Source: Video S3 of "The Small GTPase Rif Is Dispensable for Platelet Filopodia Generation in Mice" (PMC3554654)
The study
The authors made a constitutive RhoF knockout mouse and compared its platelets with those of wild-type littermates, testing shape, behaviour on coated surfaces, aggregation and secretion.

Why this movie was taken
It is the wild-type control on a fibrinogen-coated surface; a matching movie shows RhoF knockout platelets. Washed platelets were added to a well of a plastic chamber slide holding buffer at 37°C, without flow, to a final 3×10^7 cells/ml. The coating is probably 100 µg/ml fibrinogen, as for the coverslips; no added thrombin is mentioned for this movie. Imaging is live, label-free differential interference contrast (DIC), single panel, greyscale; there is no fluorescent marker. Images were collected at 1 frame/s for 20 min, but the file has 600 frames. No clock or scale bar is printed.

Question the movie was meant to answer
How do the number, shape and outline of wild-type platelets on fibrinogen change over time, if at all?

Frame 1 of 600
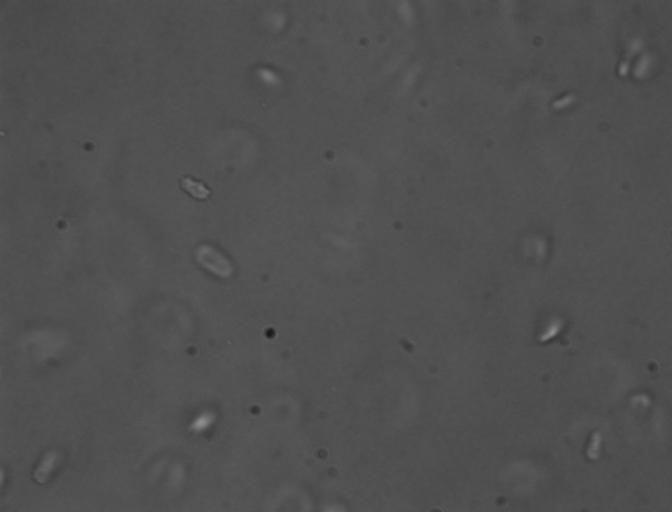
Platelets, small anucleate discs held flat by a marginal microtubule coil and a spectrin-actin cortex, are settling through still buffer onto immobilised fibrinogen. From other work, integrin αIIbβ3 on even a resting platelet can bind surface fibrinogen. Src and Syk kinases then signal inward, and released ADP and thromboxane amplify the response. Actin is rebuilt into filopodia and sometimes lamellipodia, although mouse platelets on fibrinogen without thrombin usually spread only partly. RhoF drives filopodia in other cell types, probably through formins of the mDia family, so this wild-type movie sets the normal course of attachment and protrusion against which the knockout is judged.

At this point the population is mostly unattached or only just arriving. Few cells lie near the focal plane, and many more are blurred, which places them at other depths, presumably still sinking. Most sharper cells are compact ovals or narrow rods, as expected of smooth discs seen tilted or edge-on, and none shows a clear filopodium or a broad spread sheet. One small platelet in sharp focus has an uneven, scalloped edge beside a smooth oval neighbour; it may have touched down and begun its shape change, but a single frame cannot establish adhesion.

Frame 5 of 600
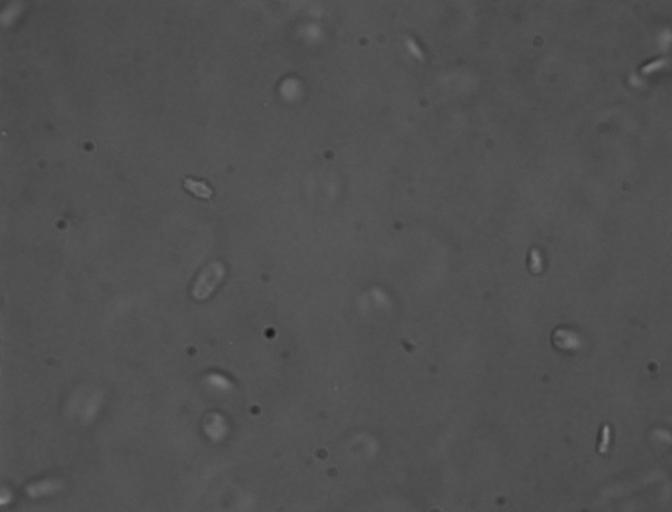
Most platelets are still free in the buffer, carried by Brownian motion and weak residual currents as they sink. Several drift the same general way while turning: a bright narrow rod opens into an oval, and a blurred disc near it becomes a sharp rod. A stiff disc, held flat by its marginal coil, looks like this as it tumbles, so these changes in outline reflect orientation, not actin remodelling. Blurred cells coming into focus suggest continuing delivery towards the focal plane.

The scalloped platelet behaves differently, keeping its place, angle and uneven edge with only a slight shift while its neighbours travel. This strengthens the case that it is attached, probably through αIIbβ3 on fibrinogen, though the bond itself cannot be seen. The smooth oval beside it swings round early, then turns little while shifting slightly; it may be near the surface or weakly tethered, but is not firmly fixed. No platelet has clearly extended a filopodium or begun to spread.

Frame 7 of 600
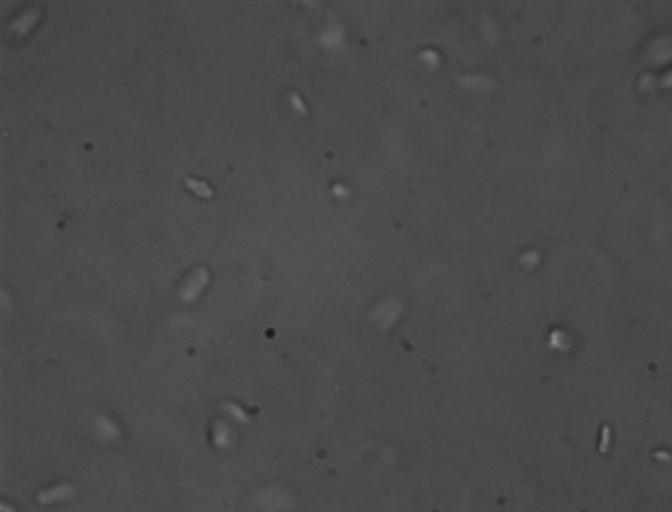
Most platelets are still in suspension, but a second candidate for attachment now stands out. A narrow, edge-on platelet on the far side of the field keeps its position, angle and sharp focus while those around it tumble. A free disc would be expected to rotate, so this one is probably held at its rim by a small αIIbβ3–fibrinogen contact. The scalloped platelet also stays put with no clear growth of its projections.

The smooth oval near it tilts narrower, shifts by less than its own length and blurs slightly, but does not leave its neighbourhood. It is clearly not fixed; whether it is free just above the fibrinogen or loosely tethered cannot yet be decided. Two other platelets, one small and one rounder, change outline sharply while moving little. They could be pivoting on a weak contact or simply tumbling near the surface. Two blurred platelets draw close in projection, but unknown depths mean this is not evidence of aggregation. No new filopodium or spreading is visible, so shape change still lags behind arrival.

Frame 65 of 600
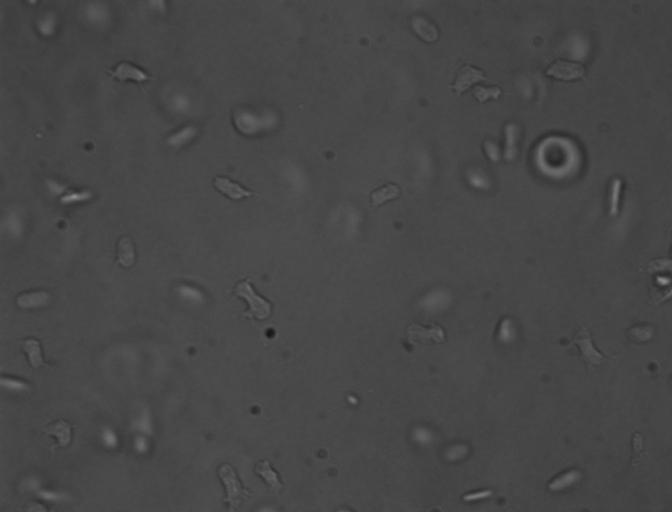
The wild-type platelets have moved from arriving to adhering and remodelling: a dozen or more now hold their places with angular, projection-bearing outlines, while others still tumble. They probably bind through αIIbβ3, with outside-in signalling driving actin polymerisation against the membrane. Attached cells all shift the same way by somewhat less than a platelet length, which suggests stage drift rather than crawling.

Shape change follows contact after a variable delay. The rounder, undecided platelet was landing: it turned ragged by about frame 12 and now has fine processes at both ends. The edge-on platelet opened and grew a fine filopodium by about 16. The smooth oval beside the scalloped cell kept turning until about 18, then held still and smooth for some 30 frames before becoming waisted and spiky. A disc that settled face-on stayed circular, then became a flat, angular sheet.

Not all arrive singly. A blurred clump of about five platelets sinks as one unit and lands near the field's edge by about 34, so these were probably joined in suspension. Spreading remains partial. The large ring-shaped body is probably a contaminating red cell.

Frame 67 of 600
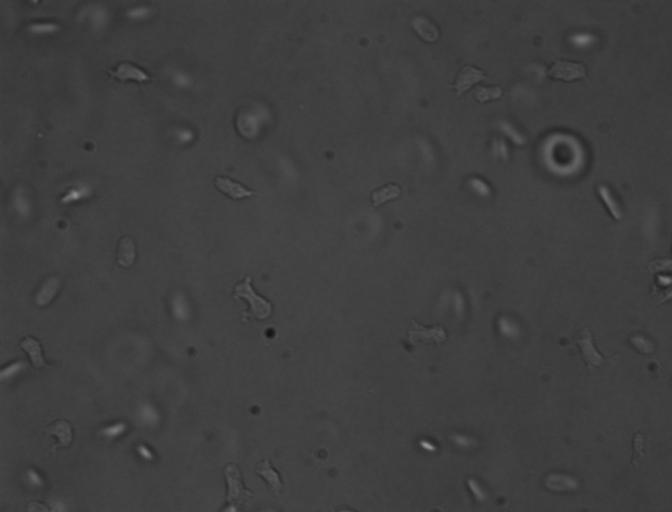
Over these two frames the adherent platelets barely change, while those still in suspension turn substantially. That separates the slow, actin-based remodelling of attached cells from the fast Brownian tumbling of free discs. The waisted, angular and spiky platelets keep their places and main processes, consistent with several αIIbβ3–fibrinogen contacts and a cytoskeleton rebuilt over many frames. Small differences, such as a fuller outline in the knobby platelet of the close pair and a sharper tip on a spiky one, are too slight to call growth.

Two smooth ovals stay fixed in position and angle, so they are probably attached but little remodelled, whereas a similar oval swings through a large angle and is evidently free. The sharp rod near the presumed red cell also swings, its far end moving less than its near end; it may be pivoting on a weak tether, but free rotation is equally possible. The red cell shifts more than the adherent platelets, so it is probably not attached.

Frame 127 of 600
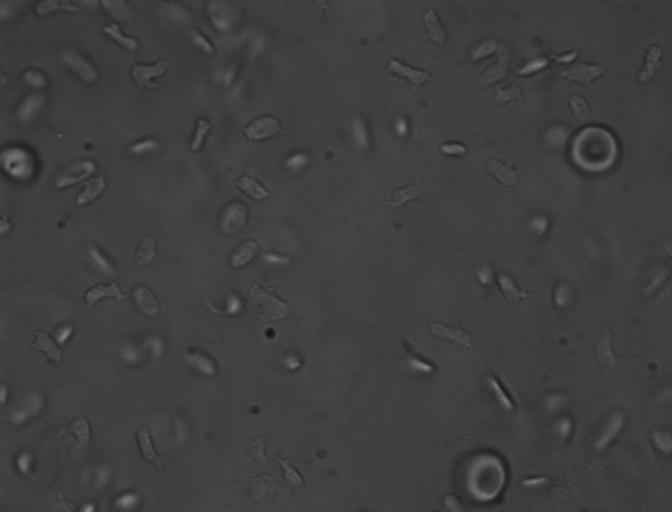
Wild-type platelets keep adhering while earlier arrivals move from spiky shapes towards thinner, broader contact. The waisted, spiky platelet fills in between its projections and becomes a broad, ragged-edged sheet, as expected if branched actin, probably Arp2/3-driven, adds lamellipodia to earlier filopodia. It and several older cells also become fainter, consistent with flattening, though a slight focus change could contribute.

Timing varies between cells. A newcomer first seen edge-on becomes bent and angular within about ten frames, then extends a slender, filopodium-like process and ends with several short points. A tilted, spiky platelet opens into a flatter oval in place, whereas a face-on disc stays round for most of the interval before elongating and acquiring a small point. One stationary oval changes only slightly. Such differences probably reflect local integrin engagement and agonist exposure.

The common sideways shift of adherent cells remains stage drift. Neighbouring platelets are more crowded near one edge, but separate landings explain this without aggregation.

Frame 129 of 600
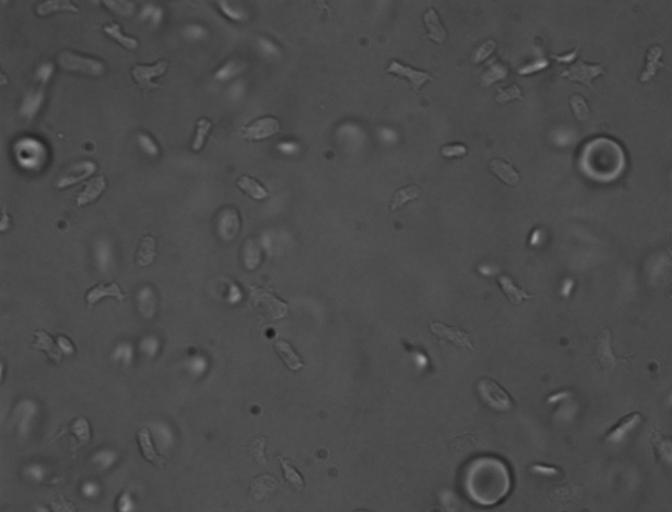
The adherent wild-type platelets hold their shape over this brief interval, while loosely held and free cells reorient. The bent platelet, the spiky cluster and the broad ragged sheet keep their places and main outlines, consistent with multiple αIIbβ3–fibrinogen contacts and slow actin remodelling.

Some cells cannot be classed. A bright platelet swings through a large angle beside a dark spot, but the spot is a fixed mark in the optics, present before any platelet lay there, so it is not a stalk and gives no evidence of a tether. Another's curved process fades as its body turns, so tilting out of focus explains the loss better than retraction.

A blurred platelet becomes a sharp, elongated oval, and an edge-on rod opens towards its face; both may be lying down on fibrinogen, though tumbling could look the same. A small platelet turns flatter against a ragged neighbour, too briefly to indicate aggregation. Several smooth ovals rotate or blur, so smoothness often marks cells not yet secured. The presumed red cells also shift or tilt, as expected if unattached. No new filopodium or spreading is convincing.

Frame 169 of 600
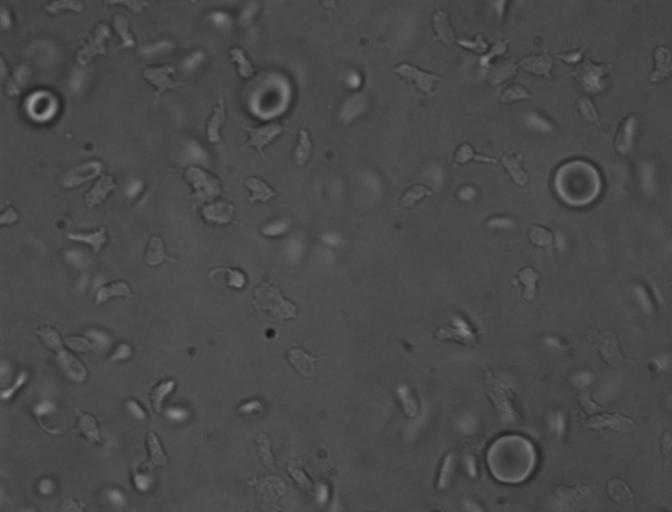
The wild-type platelets keep landing, and those that have landed now remodel quickly. A smooth oval near the lower red cell turns angular, then becomes a faint, ragged sheet within about 20 frames, and a tilted rod nearby opens into a similar one. Both fit αIIbβ3 signalling driving lamellipodial actin as the disc flattens. Another smooth oval, unchanged for a long time, grows one slender filopodium within about 13 frames and keeps it, so protrusion need not lead straight to spreading. Two newcomers settle side by side and become scalloped within 10–20 frames, possibly primed by ADP and thromboxane from earlier arrivals.

One rounded platelet first puts out two or three short points, then by about frame 157 a single knobbed process reaching its neighbour; real contact is uncertain. In another close pair, one oval stays smooth while its neighbour becomes serrated, so responses differ even between cells sharing the same medium. The older ragged sheet persists without obvious retraction.

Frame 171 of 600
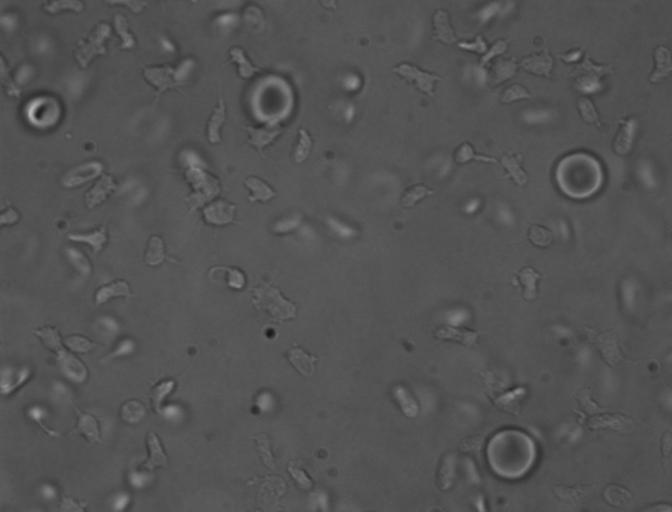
The adherent platelets hold their contacts and shapes while free ones pass over them without being captured. A bright platelet overlapping a ragged, partly spread cell at 169 separates from it within a frame, and the cell beneath keeps its outline. Near the lower red cell, another free platelet swings across a faint spread sheet; the apparent reshaping there is mostly overlap. Projected contact is therefore not aggregation. Stable platelet-to-platelet bridging usually needs activated αIIbβ3 and a soluble ligand such as fibrinogen, probably scarce around washed platelets.

One platelet with a long, curved process behaves differently: its body moves and the process straightens, while the far end stays near the same place. The process may be a flexible filopodium or membrane tether bound at its tip, although tilting could contribute. A nearby edge-on platelet opens into a round, smooth disc, by turning rather than spreading, and may be settling face-on. No new spreading is convincing, so remodelling remains slower than this interval.

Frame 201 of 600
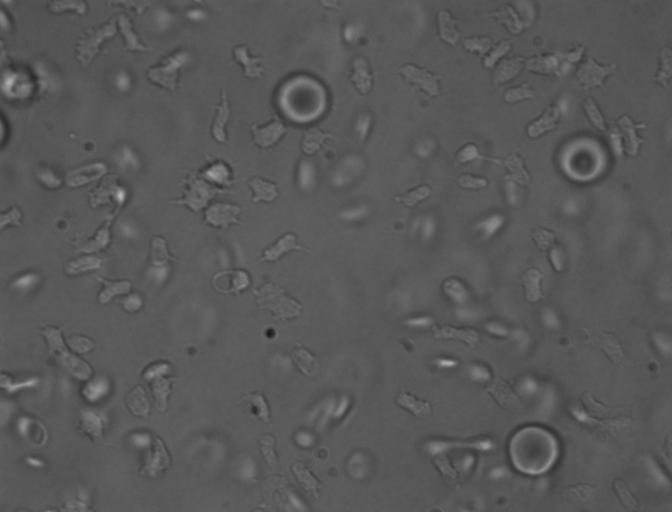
Wild-type platelets keep landing and now convert from smooth to spiky soon after settling. A rod near the field's centre lies flat and grows slender, filopodium-like processes from both ends within about 20 frames. A smooth oval above the lower red cell first tilts, then becomes ragged in about 10 frames, while a tilted oval beside the right-hand red cell opens into a many-pointed sheet. αIIbβ3 outside-in signalling probably drives this actin assembly, perhaps hastened by ADP and thromboxane released locally.

Earlier arrivals remain attached, without convincing retraction. The red cells slide away from platelets that stay put, confirming that the red cells are not anchored.

One spiky platelet spreads beneath a bright partner that stays with it for about 25 frames, despite shifting. That partner may be held by platelet-to-platelet contact, unlike the brief passers-by, though separate anchorage is possible. In another cell, the curved process closes into a loop; whether it is a curled filopodium or the rim of a thin sheet is unclear.

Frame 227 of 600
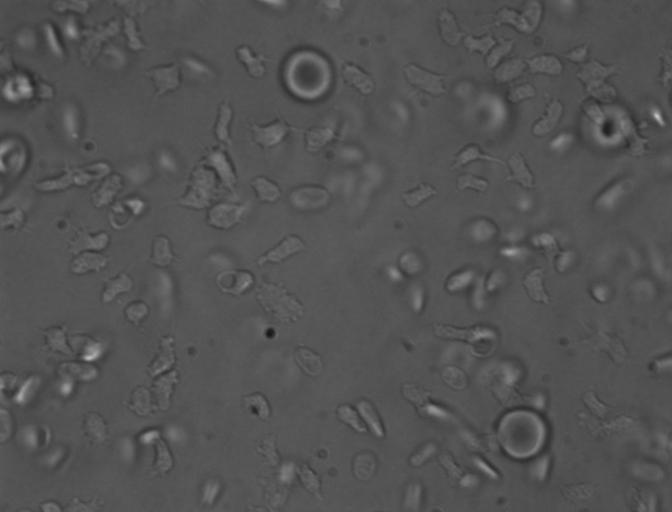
The wild-type platelets are shifting from spiky to broader, smoother-edged contact, while new discs keep landing. The central rod's slender processes have mostly shortened or merged into a wider body, and the ragged platelet in the left-hand cluster has lost long spikes while keeping its sheet. Its bright partner stays and lengthens into an angular shape beside it, which strengthens the case for stable attachment, whether to the cell or the fibrinogen. Lamellipodial actin filling between filopodia could explain the spike loss, though some may have retracted.

The platelet with the knobbed process near the right-hand red cell keeps that process as its rounded body becomes thinner and angular, so a filopodium can persist during flattening.

Several newcomers, including a large oval near the centre, hold position for about 10 frames but stay smooth, so the delay before remodelling remains variable. The right-hand red cell wanders over adherent platelets without dislodging them, as expected of firm, probably αIIbβ3-mediated anchorage.

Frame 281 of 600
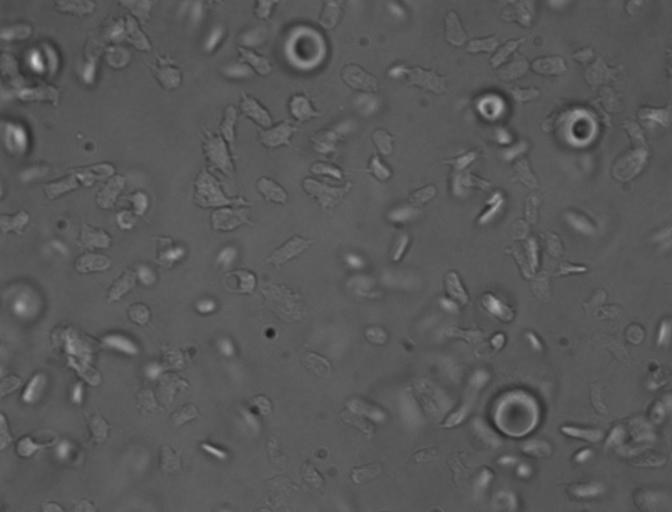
Wild-type platelets keep flattening, and newcomers are filling gaps beside attached cells. The bright partner in the left-hand cluster broadens into its own serrated sheet, so it probably holds fibrinogen directly rather than only its neighbour. The smooth oval near the centre becomes a ragged sheet, though a second platelet overlaps it. The paired ovals left of the lower red cell stay smooth for roughly half the interval, then turn faint and uneven. Lamellipodial actin downstream of αIIbβ3 probably drives this delayed spreading.

The long-processed platelet near the right-hand red cell loses its filopodium: the process thins, still reaching towards its neighbour, then is gone within about 10 frames, leaving a compact, angular body. Retraction or detachment at the tip could both explain this, so the persistence I noted was temporary.

Below it, several arrivals settle in succession into a chain; one becomes spiky within about 10 frames. Crowding from separate landings remains likelier than aggregation.

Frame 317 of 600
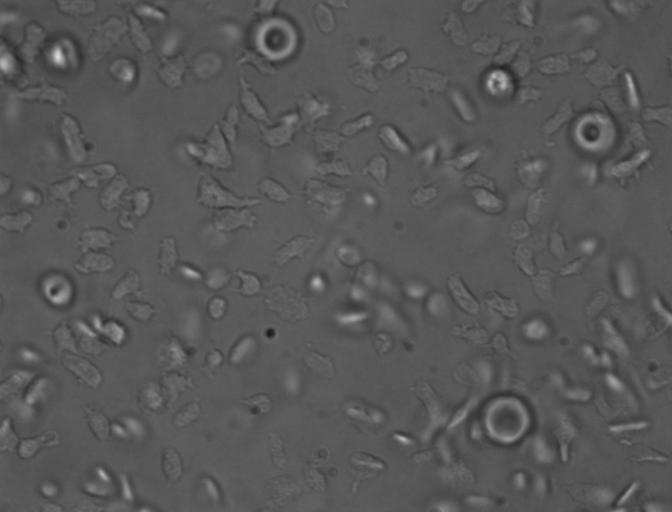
The wild-type platelets keep moving from tilted, point-held contact to flat contact, while more arrive from suspension. In the chain below the right-hand red cell, a narrow, spiky platelet with a long tapered end shortens and opens in place within about 20 frames. Its neighbours also flatten with separate outlines, favouring individual attachment over aggregation. Nearer the lower red cell, a bright, tilted platelet first opens into a smooth oval, then becomes a faint, angular sheet. Actin-driven spreading, probably downstream of αIIbβ3, could build on such a landing by adding contact area.

The responses still vary. A newcomer left of the chain lies down but stays largely smooth, whereas the platelet just above it keeps a slender process and remains tilted. Beside the lower red cell, a tapered platelet swings while its narrow end stays nearly fixed, suggesting attachment at that tip. Beside the right-hand red cell, a serrated outline appears soon after bright rods arrive, but overlap with an older oval makes rapid remodelling uncertain.

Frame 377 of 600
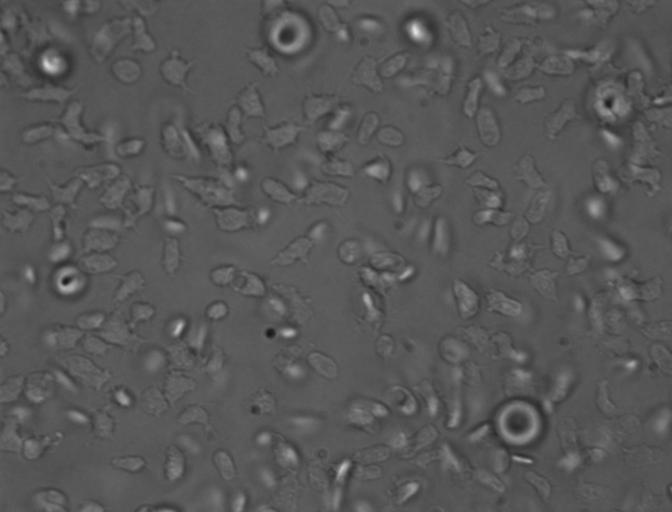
The wild-type platelets are still accumulating, and those already attached diverge: some extend filopodia while others shorten them and broaden. An elongated, smooth platelet in the upper left becomes tapered, then wide-based and pointed within about 30 frames. Farther toward the top, an angular platelet ends with a rounder body and several fine filopodia, beside a newcomer that is still a smooth disc. The tilted, tapered platelet near the centre opens into a small star. Above the lower red cell, a smooth oval turns tapered within about 20 frames, then broadens and becomes angular. Formin- and Arp2/3-driven actin networks probably coexist, so spikes and sheets need not form one fixed sequence.

Several bright, tilted platelets near the centre come together. From about 335 to 350 they hold the same arrangement while partly blurred, so at least some are probably attached to one another and not yet flat on fibrinogen; by about 366 they lie sharper as a compact, jagged group. This is good evidence for platelet-to-platelet contact, though stacked separate landings remain possible. The long strand beside the lower red cell could be a stretched process or overlapping edge-on cells.

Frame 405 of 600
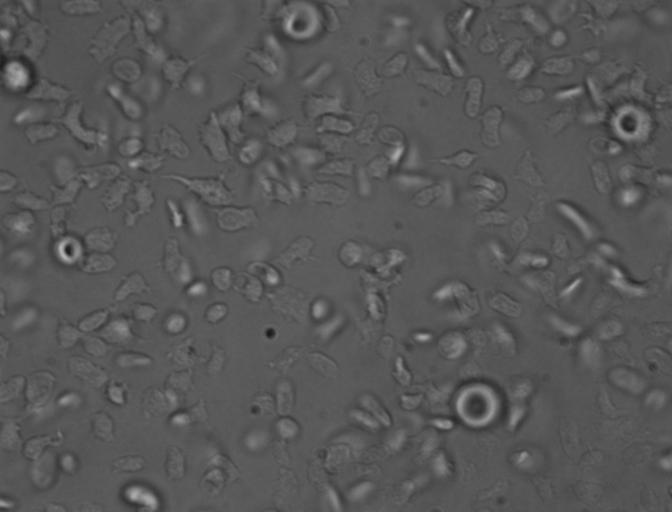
The attached wild-type platelets keep reshaping their edges while new discs land, and filopodia are lost in some cells and kept in others. The small star right of centre loses most of its side points and becomes a tapered body drawn out at both ends. The long-tailed platelet in the left half keeps its process, which now reaches a little farther, perhaps supported by bundled actin and an adhesive tip. Of two neighbouring elongated ovals below the top edge, the larger stays smooth at first, then becomes waisted and squared-off within about 20 frames. A long-settled oval below centre grows fainter in place but keeps its smooth outline; brief focus shifts dim neighbouring cells too, so this is not good evidence of flattening.

The jagged central group persists and loses bright, raised parts, so its members are probably settling onto fibrinogen; this weakens the case for a growing aggregate. The strand beside the lower red cell separates into two short bodies, so it was probably overlapping edge-on platelets, not a stretched process.

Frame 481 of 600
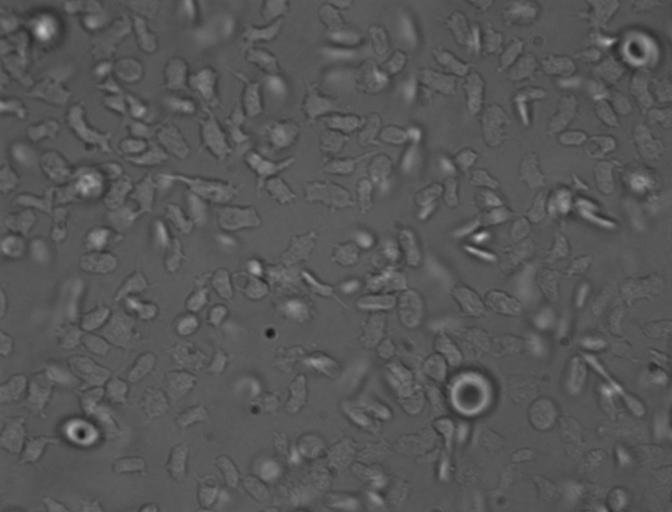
The wild-type platelets are packing the fibrinogen more densely, mostly as many small, separate contacts rather than a growing aggregate. Above the lower red cell, two platelets that were already attached side by side keep their places and slightly angular, oval outlines while bright free rods pass over them. By that red cell's rim, one smooth oval settles and becomes flatter and more angular as others land next to it. New ovals also lie around the jagged central group, which does not clearly build into a mound.

Some attached cells remain poorly spread. The round disc in the upper left keeps its place and smooth rim throughout, so its marginal coil is probably still intact. The long-tailed platelet retains and slightly lengthens its process, suggesting that a bundled-actin core and adhesive tip can stabilise it. The small star right of centre ends more compact, probably by retracting its drawn-out ends.

Just below the lower red cell, a stretched platelet with two swollen ends and a narrow neck comes into view by about 413 and swings around its nearly fixed upper end for some 70 frames, good evidence for a point attachment. The new strand farther right may be overlapping edge-on cells.

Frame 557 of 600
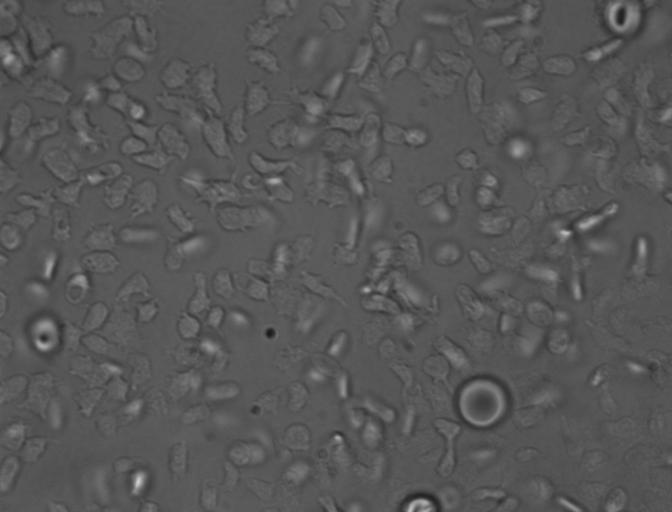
The attached wild-type platelets continue to remodel, and individual cells still switch between protruding, retracting and flattening. The smooth oval beside the jagged central group appears edge-on at about 487, so it was not yet firmly held, then turns spiky and has a long, forked process by about 512 that persists for 30 frames or more; formin-bundled actin may support it. The long-tailed platelet does the opposite: its process thins and shortens after about 517 as the body becomes ragged, but a shorter one remains. Left of the central group, another tapered platelet flattens but keeps its thin tail.

The stretched platelet below the lower red cell stops swinging by about 504–517 and flattens with both ends widened, suggesting that its free end has gained an αIIbβ3–fibrinogen contact. Two discs to the right above that red cell settle and stay smooth, as does the round disc in the upper left.

The central group looks more rugged after bright platelets arrive, so platelet-to-platelet contact remains possible, though overlap could explain this. The right-hand strand disappears, favouring overlapping mobile cells.

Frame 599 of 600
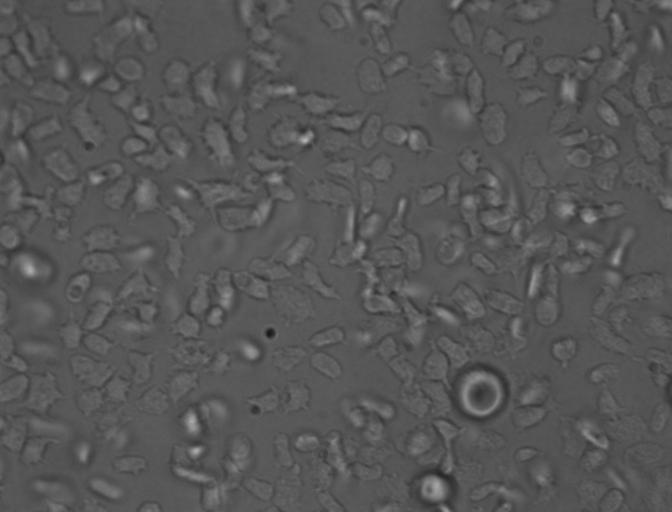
By the end, wild-type platelets are still landing and changing their edges on a densely occupied fibrinogen surface, with no sign of a final, uniform shape. A smooth disc to the right of the lower red cell holds its place for most of the interval, then becomes cup-like with a short point within about 10 frames. In the close pair above the field's centre, the rounder member gains a slender, filopodium-like process. Left of the lower red cell, one newcomer lies down by about 574 beside a long-settled oval; both stay smooth for the next 25 frames, as does the long-settled disc in the upper left.

Protrusions remain reversible: the forked process beside the central group becomes hard to separate from a broader, angular body, through retraction, filling-in or overlap. The dumbbell keeps its flared upper end, while a drifting round cell obscures its lower end.

The central group has not grown into a mound. The wild-type course is therefore accumulation with partial, asynchronous spreading, probably sustained by αIIbβ3-driven actin turnover; RhoF's contribution needs the knockout comparison.

